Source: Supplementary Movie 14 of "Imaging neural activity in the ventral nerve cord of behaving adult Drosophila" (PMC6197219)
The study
The authors open the dorsal thorax of adult Drosophila and use 2-photon microscopy to record neural activity in the ventral nerve cord (VNC) while the tethered fly moves its legs on an air-supported ball. They also made a transgene, Act88F:Rpr, that expresses the cell-death protein Reaper under a flight-muscle promoter, intended to remove the indirect flight muscles and ease dissection.

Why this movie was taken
To compare flies carrying the transgene (Act88F:Rpr; elav-GAL4/+; UAS-GCaMP6s/+; left half) with controls lacking it (elav-GAL4/+; UAS-GCaMP6s/+; right half). Three rows per genotype, apparently one fly each. Each pair has a greyscale side-view behaviour video (fly on a spotted ball) and, to its right, a horizontal 2-photon section of the VNC. Green is GCaMP6s, a calcium sensor expressed in neurons, brighter when calcium rises. VNC images were acquired at 1.7 frames per second with constant laser intensity and detector gain. Playback speed, scale and clock are not given.

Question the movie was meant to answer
How do VNC calcium signals during behaviour compare between Act88F:Rpr and control flies?

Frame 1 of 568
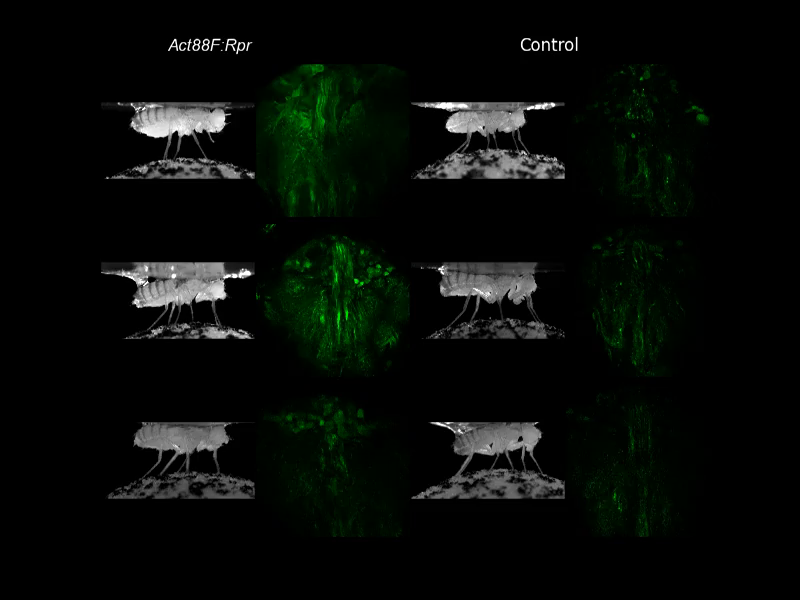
The ventral nerve cord is the fly's counterpart of a spinal cord: descending axons carry commands from the brain, local interneurons and motor neurons turn them into leg movement, and ascending axons return information from leg sense organs. With elav-GAL4 driving GCaMP6s across neurons, each section shows axons as long parallel tracts near the midline, synaptic neuropil as fine speckle on either side, and cell bodies as round profiles clustered mostly at one end, probably anterior.

Act88F:Rpr should kill the indirect flight muscles, which power the wings rather than the legs, so walking circuits should be spared if Reaper stays confined to muscle. The comparison tests whether cord activity and behaviour remain comparable.

All six flies are upright with legs on or near the ball; the first Act88F:Rpr fly holds a foreleg off it, so posture is actively supported in both genotypes. GCaMP6s is already brighter in the tracts and neuropil of the first two Act88F:Rpr flies, and in the second fly's somata, than in controls, whereas the third is nearly as dim as controls. Resting calcium could be raised, but sensor level, section depth or clearer optical access could equally explain this; one frame cannot show activity, only changes over time can.

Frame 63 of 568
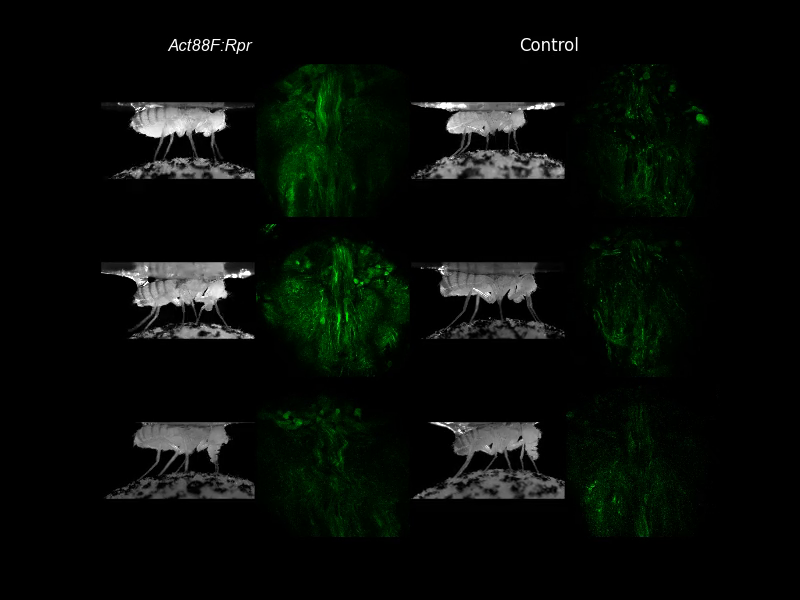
Walking circuits in all six flies switch on almost together: the ball starts turning under each animal between frames 57 and 63, about 0.2 s apart. Such synchrony suggests a shared cue, such as an air puff, or clips aligned on walking onset; no cue is visible. Beforehand the first Act88F:Rpr fly stretches a foreleg forward and replants it, and the second and third, like the third control, extend what is probably the proboscis.

GCaMP6s rises across the neuropil of every cord, about 1.2- to 1.6-fold over the previous section. A switch to walking should recruit premotor interneurons, motor neurons and leg sensory axons together, so a broad gain fits in both genotypes. Each section takes about 0.6 s and its timing against the behaviour is not marked, so the rise cannot be said to precede the first step. Proboscis motor neurons lie in the brain (PMC5315463), so they cannot be its direct source.

Anatomy holds best in the second Act88F:Rpr and first control cords. Elsewhere fibres change outline, so those gains mix calcium with displacement.

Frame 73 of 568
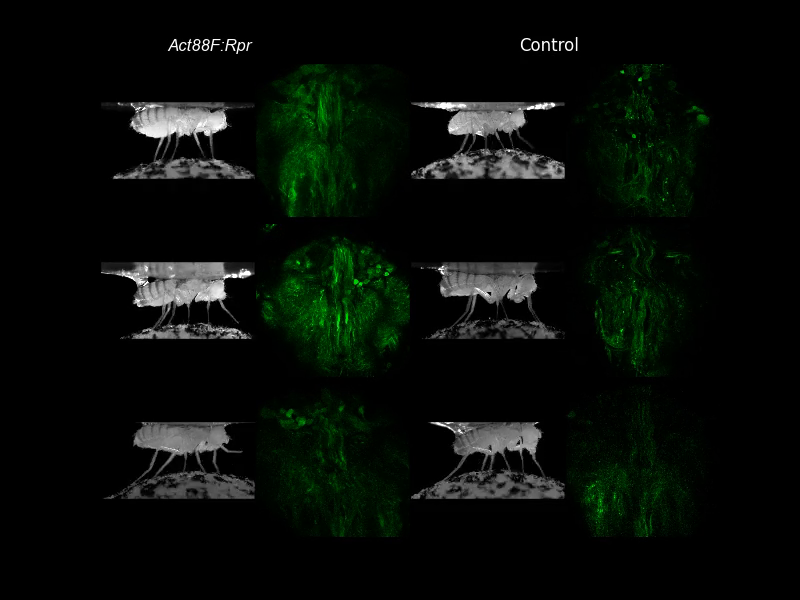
Leg circuits in every fly are now producing stepping, vigorous in most and only a small shuffle in the second control. The first Act88F:Rpr fly swings a foreleg forward and replants it three times, and the second retracts its proboscis and steps with several legs. In the third fly of each genotype the proboscis also withdraws before a foreleg reaches forward. Reaper has therefore left these flies able to alternate swing and stance.

GCaMP6s rises further across the neuropil of all six cords, by roughly 10–40% over the preceding section, as expected if premotor networks and leg sensory input are being recruited with walking. The rise is therefore not particular to the transgene. Individual swings cannot be read from it: steps outpace the 1.7 Hz imaging, and GCaMP6s decays slowly. In the third control the posterior gain is strongest on one side, probably from activity.

The second control cord also changes abruptly, and wavy midline axons come into view, so displacement probably adds to its gain. Changed fibre outlines likewise cloud both first-row cords.

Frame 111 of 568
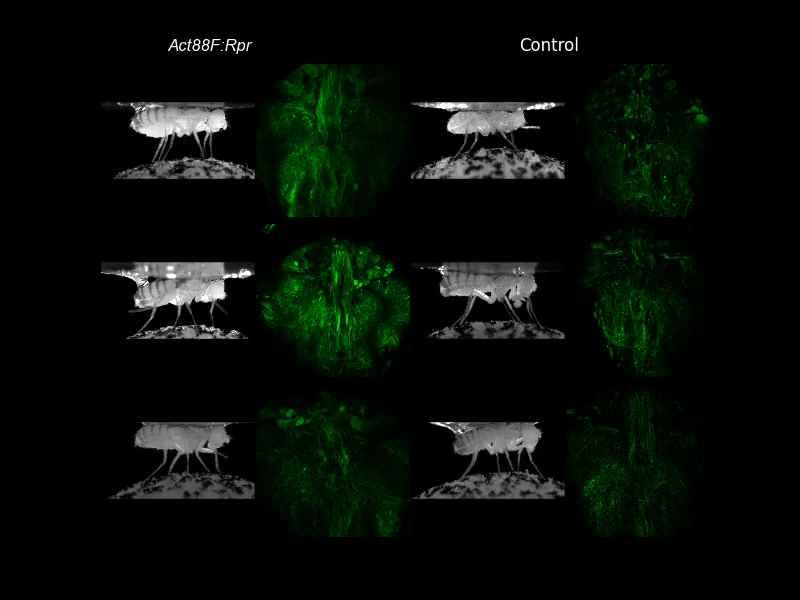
Walking now engages the leg circuits of all six flies, and the ball turns under each for most of this stretch. The second control, previously almost still, lifts a hind leg beneath its abdomen, reaches with a foreleg, swings the hind leg back, then lowers its proboscis. The first control pauses with a foreleg held high, then walks on; forelegs still raised at the end, here and in the third Act88F:Rpr fly, belong to stepping, since the ball keeps turning. Both genotypes can thus move individual legs while the others support the body.

Neuropil GCaMP6s stays high or climbs in five cords, consistent with continued premotor and sensory drive; the second Act88F:Rpr cord does so with stable anatomy. The third control is the exception. Its posterior neuropil dims as its midline tracts sharpen, which could be falling calcium, displacement, or both, because the fly is still walking.

In the second control, wavy midline axons give way to shorter fibres and anterior somata, so walking probably carries the cord through the optical section. The first Act88F:Rpr cord also shifts late, exposing wavy posterior axons.

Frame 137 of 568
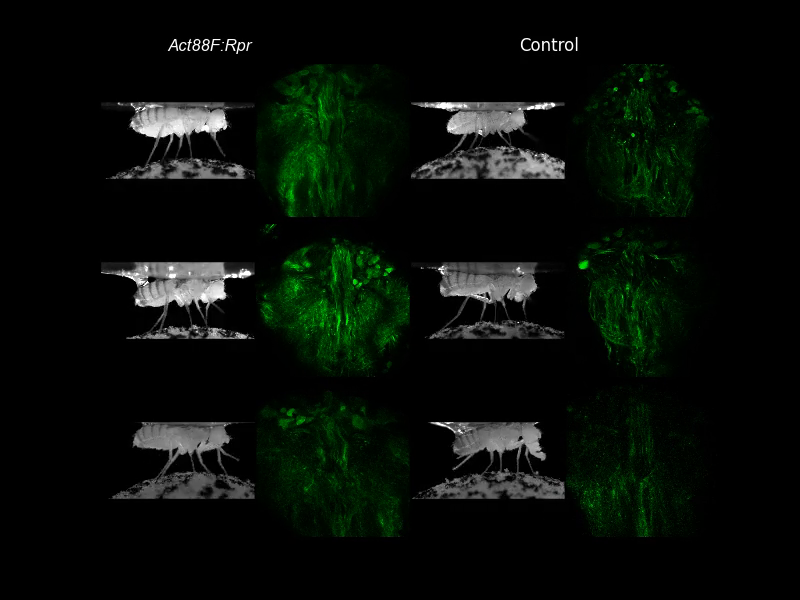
Stepping continues in both genotypes and the cords keep shifting with it, with proboscis posture as another possible mechanical influence. Around the time the second control retracts its proboscis and briefly stops the ball, a bright anterior soma and fibres looping along the same lateral edge appear together. A single soma could be firing strongly, but neighbouring structures appear with it, and this is one optical section, so the cord has more likely moved to a new depth.

The third control extends its proboscis, raises a hind leg and nearly stops walking. Its tracts change outline and bright posterior neuropil and axons occupy a different part of the section, but the overall signal hardly changes, so this too looks like displacement. Head and gut movements could plausibly pull on the cord; the movie shows only the coincidence.

The first control walks while lifting and lowering a foreleg, and GCaMP6s stays high as some anterior somata and midline fibres brighten, a possible calcium rise mixed with displacement. All three Act88F:Rpr flies keep walking. GCaMP6s in the second stays high with stable anatomy, consistent with sustained drive, whereas the first cord's posterior axons blur and shift again.

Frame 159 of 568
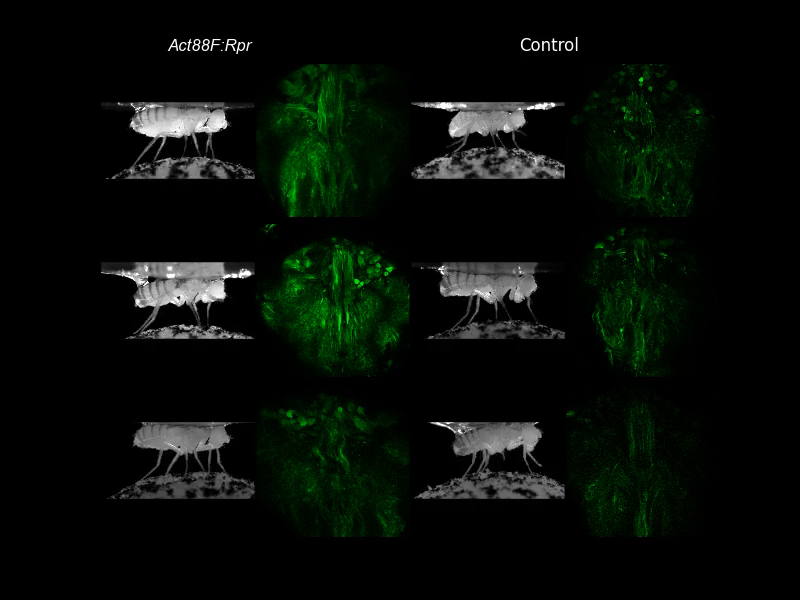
The control cords now argue more strongly that movement of the cord, rather than firing alone, drives their abrupt signal changes. In the second control, the bright anterior soma is gone in the next section, about 0.6 s later, as short transverse fibres come into view near it. GCaMP6s decays over a second or more, so calcium could hardly swap one anatomy for another; the cell has most likely left the optical section. In the first control, a midcord spot and lateral somata disappear while looping midline fibres emerge, just after a brief pause in walking and before it lifts a hind leg and foreleg, which again favours displacement.

The third Act88F:Rpr cord also shifts: its midline axons turn wavy late, as the fly plants a previously raised foreleg. Both genotypes are therefore vulnerable.

The third control retracts its proboscis, replants its legs and briefly folds a foreleg; having walked little over the last second, it shows somewhat lower posterior neuropil signal with nearly unchanged anatomy, so some calcium has probably fallen. The second Act88F:Rpr fly keeps walking and its GCaMP6s remains high, easing only slightly, consistent with sustained leg-circuit drive.

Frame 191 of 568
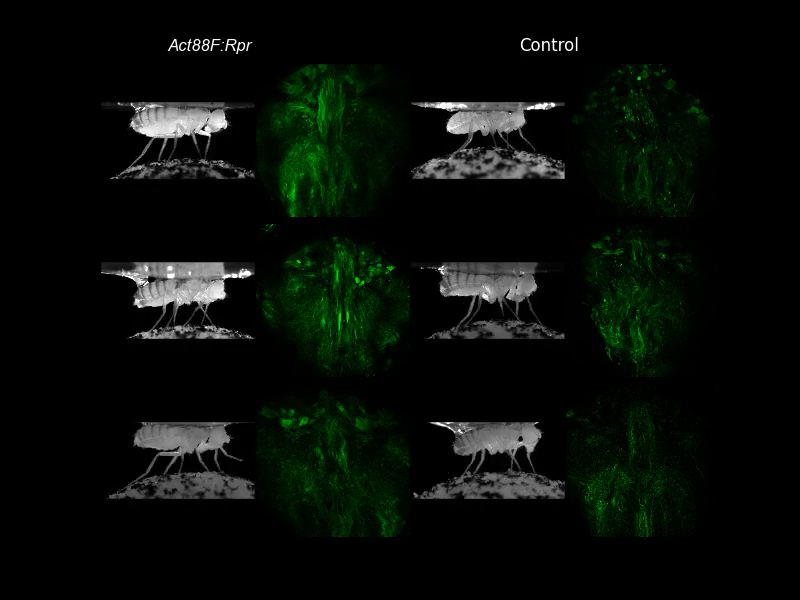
Leg-circuit activity eases wherever walking slackens. In the second Act88F:Rpr fly, which pauses and takes only a short further bout of steps, GCaMP6s falls by about a third through the neuropil on both sides over roughly a second, while the tracts and anterior somata keep their places and fade less. That fits falling calcium in synaptic networks better than a change of depth. Bleaching seems less likely, since the tracts fade less, but cannot be excluded. The first control slows to a stand by about frame 181, and its posterior neuropil dims by about a quarter, so the same fall occurs without the transgene, though its fibres also rearrange.

The third control does the opposite: its posterior neuropil brightens on both sides in the section covering the end of a stand and the start of a new walk. Recruitment for walking probably explains it, although activity for posture is possible.

In the second control, long midcord fibres appear during a hind-leg lift, then give way to speckle, again suggesting displacement. The third Act88F:Rpr fly stops briefly and resumes; its cord changes before the late foreleg reach, so leg position alone does not explain the shift. The first Act88F:Rpr fly walks with little cord change.

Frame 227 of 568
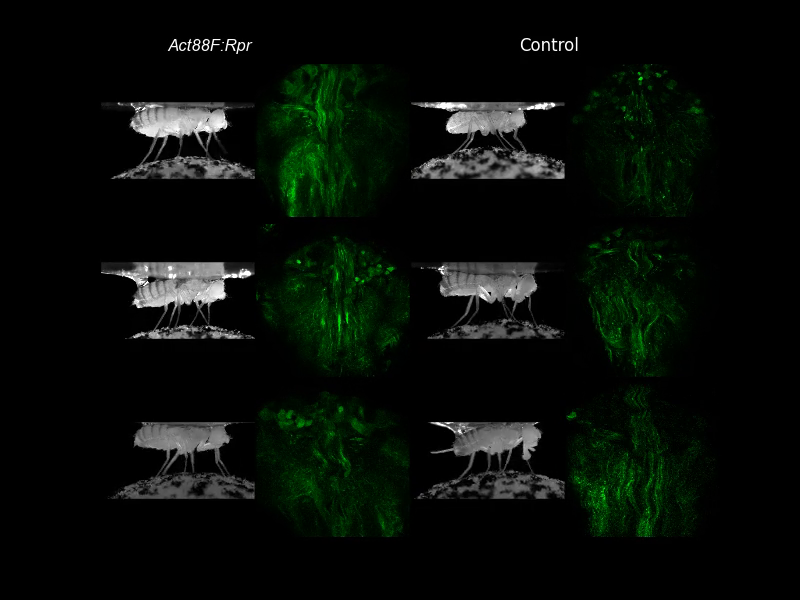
The third control now gives a strong locomotor response of its own. It walks from about frame 187, and GCaMP6s across its posterior neuropil reaches more than 1.5 times its level just before, on both sides, as expected when walking recruits premotor networks and leg feedback. Broad rises are thus not confined to Act88F:Rpr.

Mechanical deformation accompanies it. The third control's straight midline axons become a zigzag in which neighbours bend together, as expected if slack axons buckle when the cord is compressed lengthwise; side-to-side motion during a slow scan could draw the same pattern. Part of the gain may therefore be displacement. The first Act88F:Rpr and second control cords also bend late, and the third Act88F:Rpr cord's axons grow wavier.

Proboscis movement looks like an incomplete cause. The third control has already extended its proboscis before the zigzag appears, when a hind leg also stretches backward. The second Act88F:Rpr fly extends and retracts its proboscis without deforming its cord, where neuropil GCaMP6s sinks to its lowest level as the fly stops and stands.

The first control reaches with a foreleg while the ball stays still, and its neuropil signal drifts down, so a single reach need not raise bulk signal as walking does.

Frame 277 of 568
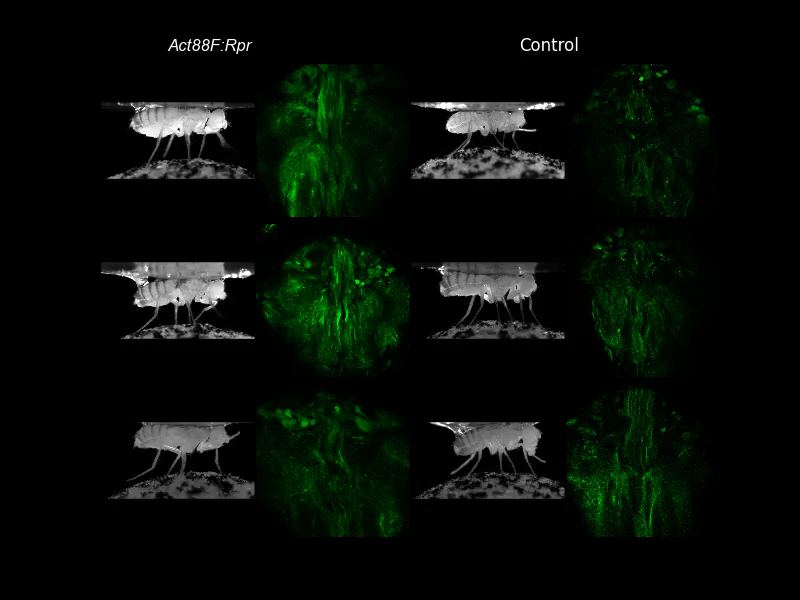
The second Act88F:Rpr cord re-engages its leg circuits as the fly starts walking again at about frame 245. GCaMP6s climbs by roughly half through the neuropil on both sides and stays high while the fly retracts its proboscis, thrusts a foreleg forward and steps. The tracts and anterior somata largely hold their positions, so calcium rather than displacement probably dominates. The first brighter section appears just before the ball turns, with the proboscis already out, but a section spans about 0.6 s, so premotor or descending drive cannot be separated from sensory feedback by timing. This recovery makes bleaching a poor explanation for the earlier decline.

The third control keeps walking with high neuropil signal, and its deformation proves reversible: its zigzag axons become a single midline kink as anterior somata enter the section, then straighten, as expected if slack axons are stretched again. Bent axons also straighten in the first Act88F:Rpr cord and leave view in the second control, so cords of both genotypes recover or shift elastically.

The first control only lifts its forelegs, moving the ball in short jerks, and its neuropil stays near its standing level. The third Act88F:Rpr fly walks with a modest further rise.

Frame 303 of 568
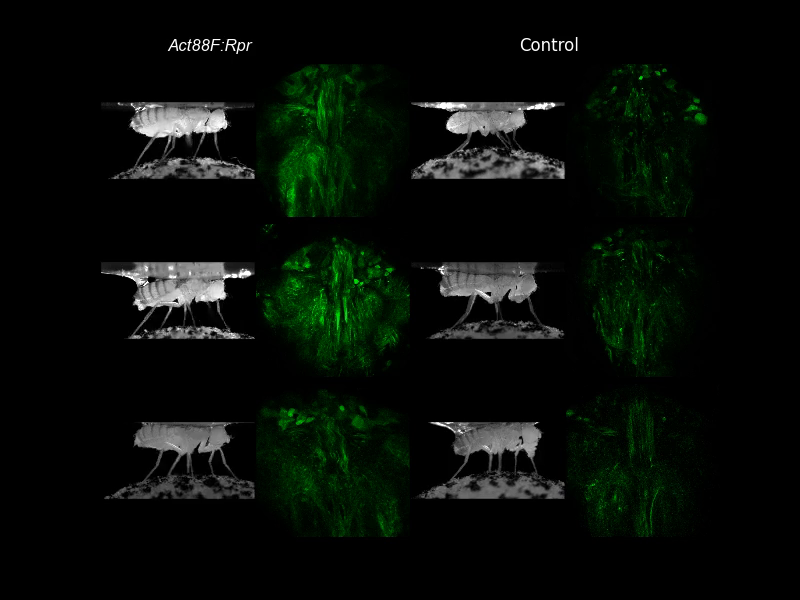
The second Act88F:Rpr fly keeps its leg circuits engaged: it walks on, folds and thrusts a foreleg, then tucks a leg up beneath its body while neuropil GCaMP6s reaches its highest level of this bout on both sides, consistent with sustained premotor and sensory drive. Its midline axons bend a little late, so this cord is not immune to displacement.

The third control loses signal from posterior neuropil over successive sections as its reaching leg comes down and it slows to a stand. Reduced leg-circuit calcium would fit, but the first drop comes while it still walks, the axon tracts also dim, and a lateral anterior fibre appears, so a depth change probably contributes. The second control's neuropil also dims as its stepping slackens.

The first control lowers its foreleg as posterior fibres fade and a lateral soma becomes prominent, while the third Act88F:Rpr cord brings new anterior somata into view after its foreleg lands. These changes look mainly mechanical. The first Act88F:Rpr fly walks throughout with high signal and little cord change, showing again that leg movement need not deform the cord.

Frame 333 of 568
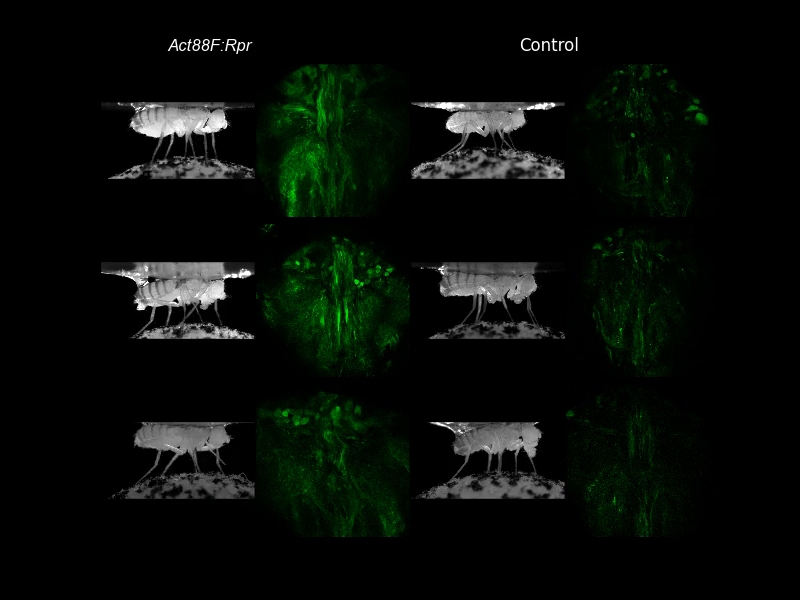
Leg circuits quieten in both genotypes as flies come to stand. In the second Act88F:Rpr cord, GCaMP6s stays high while the fly holds a foreleg thrust forward, then falls through the neuropil on both sides as stepping stops. The main tracts and lateral somata remain nearly in place, so reduced premotor drive and leg feedback, blurred by slow sensor decay, probably explain most of the fall. It continues as the fly lowers its proboscis.

The controls give the cleaner case. The second control replants its hind leg and stops walking by about frame 319; its neuropil then dims by about a quarter over two sections while the anatomy is almost unchanged. The third control keeps dimming after its walk ended at about 303, with tracts and neuropil both fading but little rearrangement. Falling calcium explains these better than a change of depth.

In the first control, a midcord spot returns as posterior fibres thin. The same structures vanished together earlier, so this cord has probably moved back toward a previous depth, and it too dims slowly as foreleg movements end. The third Act88F:Rpr cord's axons bend and its somata rearrange around foreleg reaches, while the first keeps walking with only slight tract waviness.

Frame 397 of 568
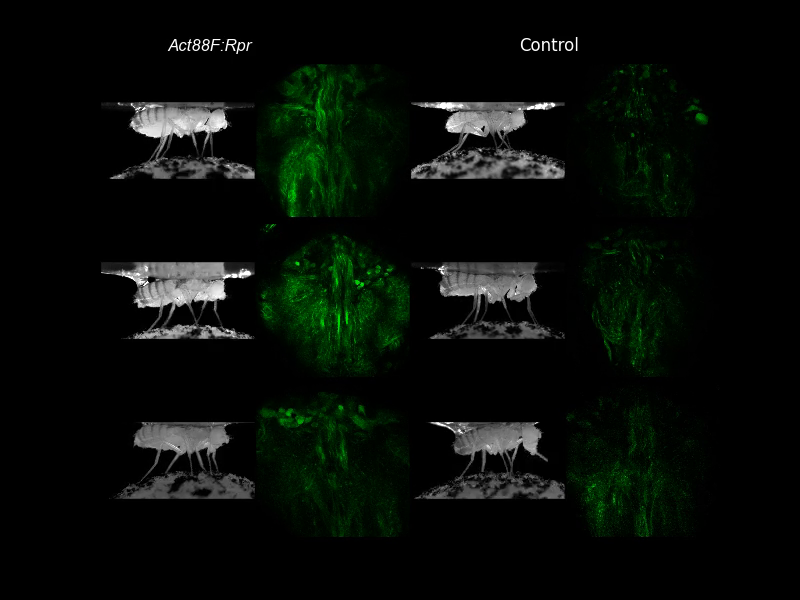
The second Act88F:Rpr fly separates proboscis movement from leg-circuit drive. It extends and then withdraws its proboscis with legs planted while neuropil GCaMP6s stays low; only with the return of walking, from about frame 382, does the signal climb by more than half on both sides. The tracts and somata largely keep their places at first, so renewed premotor activity and leg feedback probably dominate. Proboscis extension is therefore not sufficient for the rise.

Standing gives the resting level in other flies. The first control stands almost motionless, and its cord is nearly identical from section to section at its lowest signal since walking began. The third Act88F:Rpr fly stops at about 379 and its neuropil dims, though its somata and long neurites also rearrange.

In the third control, posterior neuropil brightens on both sides as the proboscis extends and walking resumes at about 388. Calcium is probably rising, but a lateral anterior soma disappears and the tracts change outline, so the cord has moved too. The second control stands until the last frames, when transverse and looping lateral fibres appear; its next walk is only a few frames away, so that section may already include its start. The first Act88F:Rpr fly bends its midline axons while walking.

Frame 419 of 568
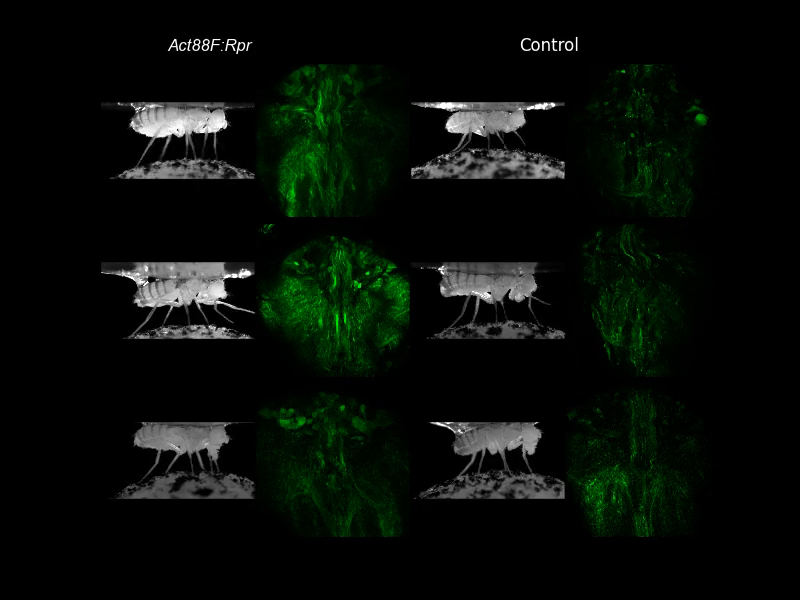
Walking recruits leg circuits again in both genotypes. The second control steps from about frame 400, the first control from 413 and the third Act88F:Rpr fly from 419, and GCaMP6s rises across the neuropil of each cord in the section that accompanies the onset, about 1.5-fold in the first control. The third control walks on with posterior neuropil high.

The second Act88F:Rpr fly walks, then reaches one foreleg forward and finally stretches both forelegs out together, perhaps to rub them. Only one new section arrives in this time; in it neuropil GCaMP6s is higher on both sides, probably from motor and premotor drive plus leg feedback. Its midline axons bend anteriorly and its somata rearrange in the same section, so part of the gain is displacement, and the signal cannot be timed within the reach.

The second control's anterior axons become S-shaped in the section that spans a foreleg extension, so movement can strain the cord in both genotypes. The third control withdraws its proboscis, and its wavy tracts straighten. In the third Act88F:Rpr cord, long oblique neurites return and somata shift, again favouring depth change. The first Act88F:Rpr fly keeps walking with little cord change.

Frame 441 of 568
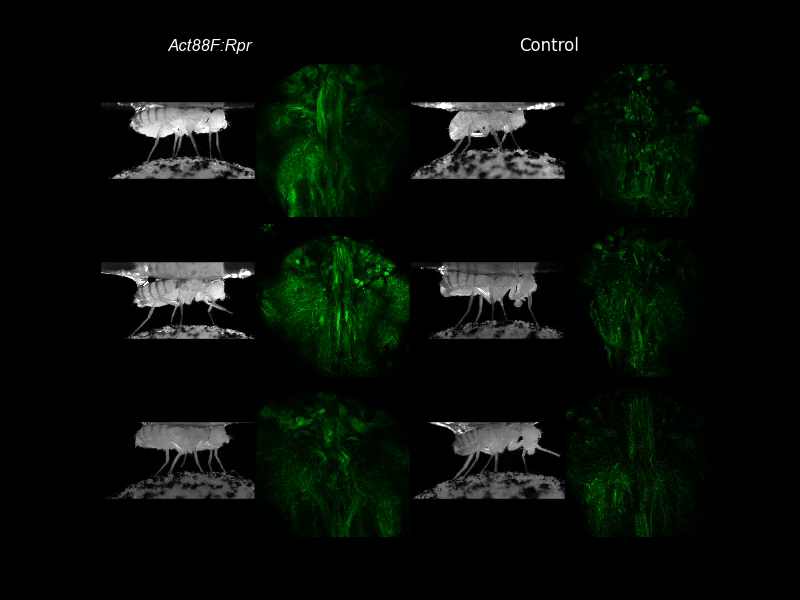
The second Act88F:Rpr fly works both forelegs in front of its head, stretched out together and then crossing, while the ball slows; foreleg rubbing is probable. Its next section shows neuropil GCaMP6s modestly lower on both sides, with the bent anterior axons straighter and lateral somata clearer. Some of the fall may be falling calcium, but tissue return contributes. No further section arrives before the forelegs come down.

The first control walks, stretching a foreleg and hind leg, and its posterior neuropil brightens by about a third. Its lateral soma fades and its posterior fibres break into spots, so displacement adds to what is probably a real locomotor rise.

In the second control, the S-shaped axons are confined to one section and are replaced in the next by anterior somata, before the proboscis visibly extends, so proboscis extension cannot easily have triggered the shift. How long the bend lasted cannot be told from sections 0.6 s apart.

The third control's posterior neuropil dims while it still walks, and its tracts change less, so calcium and displacement may both contribute. Axons straighten in the first Act88F:Rpr cord but kink in the third, so deformation remains common to both genotypes.

